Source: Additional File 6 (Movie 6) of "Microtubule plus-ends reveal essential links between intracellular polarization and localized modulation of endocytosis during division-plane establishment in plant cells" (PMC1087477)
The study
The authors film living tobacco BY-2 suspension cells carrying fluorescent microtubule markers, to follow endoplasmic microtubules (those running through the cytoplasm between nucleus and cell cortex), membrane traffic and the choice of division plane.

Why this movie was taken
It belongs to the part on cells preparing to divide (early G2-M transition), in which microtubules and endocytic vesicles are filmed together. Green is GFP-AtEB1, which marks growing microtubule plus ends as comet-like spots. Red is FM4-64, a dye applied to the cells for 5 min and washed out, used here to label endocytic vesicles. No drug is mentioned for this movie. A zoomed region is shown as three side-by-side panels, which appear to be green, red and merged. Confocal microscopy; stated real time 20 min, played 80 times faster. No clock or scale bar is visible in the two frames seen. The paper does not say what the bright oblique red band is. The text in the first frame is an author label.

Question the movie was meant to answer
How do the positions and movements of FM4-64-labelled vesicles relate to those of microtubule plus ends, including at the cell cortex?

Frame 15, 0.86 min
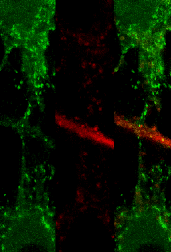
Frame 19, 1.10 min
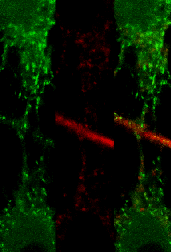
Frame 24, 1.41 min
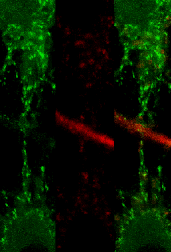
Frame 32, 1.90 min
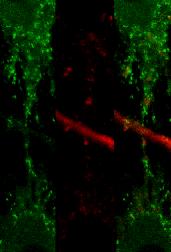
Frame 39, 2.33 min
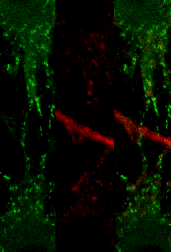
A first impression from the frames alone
Strands and membrane projections of the two cells repeatedly face each other across the shared wall. Seen: from about 0.86 to 3.2 min the lower cell's AtEB1 strand meets the boundary almost opposite the upper cell's main strand, so the two look like one line crossing the membrane band (clearest at 1.10, 1.66, 1.90, 2.27 and 2.33 min). Late in the movie, FM4-64-bearing projections on the lower face again appear opposite or close to the upper strand's foot (13.13, 13.44, 16.56, 18.28, 18.53 min), although few comets reach them. Inference: the two cells may share a preferred cortical site, such as a pit field rich in plasmodesmata, a local wall feature or a mechanical cue passing through the wall. Strands in neighbouring cells would then line up even though their comet traffic is not synchronised. Alternatives are chance in a narrow field, or a tilted wall that projects one cell's strand over the other.

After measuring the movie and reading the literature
Facing strands in two cells: cause unclear
In one pair of neighbouring tobacco cells, the microtubule-filled strands running from each nucleus to the shared wall end near the same place in about half of the minutes filmed, but they were not shown to move together, and the movie cannot tell a shared wall site from two strands that both tend to run down the middle.

What cannot be settled comes first. This is one cell pair in one focal plane; there is no wall or plasmodesmata marker and no z-stack, so the cause of the facing is untested.

The red band is the wall between two BY-2 cells (Fig. 4C). A strand carrying AtEB1 comets runs to it from each side. The facing is partly real: the dominant feet lie within 4 px, about 1 um, in 9 of 19 one-minute bins near the wall and 6 of 20 farther out. At 1-3 min they almost coincide, and at 3-4 min two legs above meet two below. Two of the four showcase frames I measured fail for the strongest legs. Late red projections lie within 8 px of the upper foot at 5 of 5 named times, times picked because they looked aligned, while the lower cell's strongest green signal is at the field's edge in 5 of the last 6 minutes.

The early strands are two strands: comets run down to the wall above it and up to it below. The late projections cannot be cleared of overlap this way.

Do the feet share a site? The tests disagree. Green feet are closer than uniform placement (p=0.012) but not clearly closer than time-shuffled pairs (p=0.12-0.27), and in the best early window they do not co-vary (p=0.995). Yet green against red (p=0.009) and whole-profile correlation (p=0.000-0.06) exceed time shifts. Many windows were tried on slow, correlated signals. The test itself works: strands known to move together give p<0.001.

Geometry is my leading reading, about 50%. The crop is centred on the wall, and early feet are near its midpoint (4 of 4 minutes above, 3 of 4 below). But both are near it in only 6 of 20 minutes overall, and in Movie 5, where the lower strand is near the midline in 19 of 19 blocks, the upper is so in 9 of 19, with a median separation of 17% of cell width, wider than the facing pair. That counts against geometry as the whole story. In Movie 7, perhaps the same pair, feet begin nearly opposite and separate under oryzalin.

The paper displays facing strands in Figs 3A and 4C-F, without comment in the passages read. No paper I opened measures them. I score it low: a true, occasional alignment in one pair, with an undecided cause.

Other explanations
1. A cue shared through the wall (pit field, plasmodesmata, wall feature, mechanics), about 20%. Needs a wall or plasmodesmata marker and more pairs: not available. For: late red projection within 8 px of an off-centre upper foot at 5 of 5 named times; matched legs at 3-4 min; whole-profile and green-red tests above time shifts. Against: no co-variation in the best early window (p=0.995); the upper foot slides from about 25 to 15-18 while lower green goes to the right edge; feet separate in Movie 7, though oryzalin weakens that test.
2. Chance and selection of striking frames, about 20%. For: 2 of 4 measured showcase frames fail; only 9 of 19 bins within 4 px. Against: uniform-placement test (p=0.012).
3. One strand seen through a tilted wall: under 5% for the comet-bearing early strands, because comets move down to the wall above it (+2 to +4 px/frame) and up to it below (-4 to -5). For the late red projections, whose near-wall comet shift is 0, this test gives no answer and overlap remains open; it needs z-stacks.
4. Common drift or focus change: not excluded; nuclear registration hit its search limit.

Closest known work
Nearest opened: PMC1087477 (source), which displays facing strands in Figs 3A and 4C-F without comparing the two cells in the passages read. What is left as new is only the measurement for this one pair. PMC9967756 (opened by keyword): BY-2 transvacuolar strands radiate from nucleus to periphery and accumulate in G2; same strands, no passage on neighbouring cells found. PMC5997327 (opened by keyword, no match; abstract): CLASP tethers endoplasmic microtubules to cortical sites in Arabidopsis; related capture, not between cells. PMC6386405 (abstract only): geometry predicts division planes in Arabidopsis embryos. From memory, unchecked: Sinnott and Bloch on phragmosomes lining up in adjacent cells near wounds.

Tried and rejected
Nuclear x-registration: hit the +/-12 px limit, not used. Whole-profile spatial lag: late optimum at -30 px follows the right-edge signal, not used as an offset. Comet speed in um/min: scale uncertain. Movies 4 and 8: no facing pair. Movie 5 as a geometry control: imperfect, upper strand at the midline in only 9 of 19 blocks, and measured away from the wall.

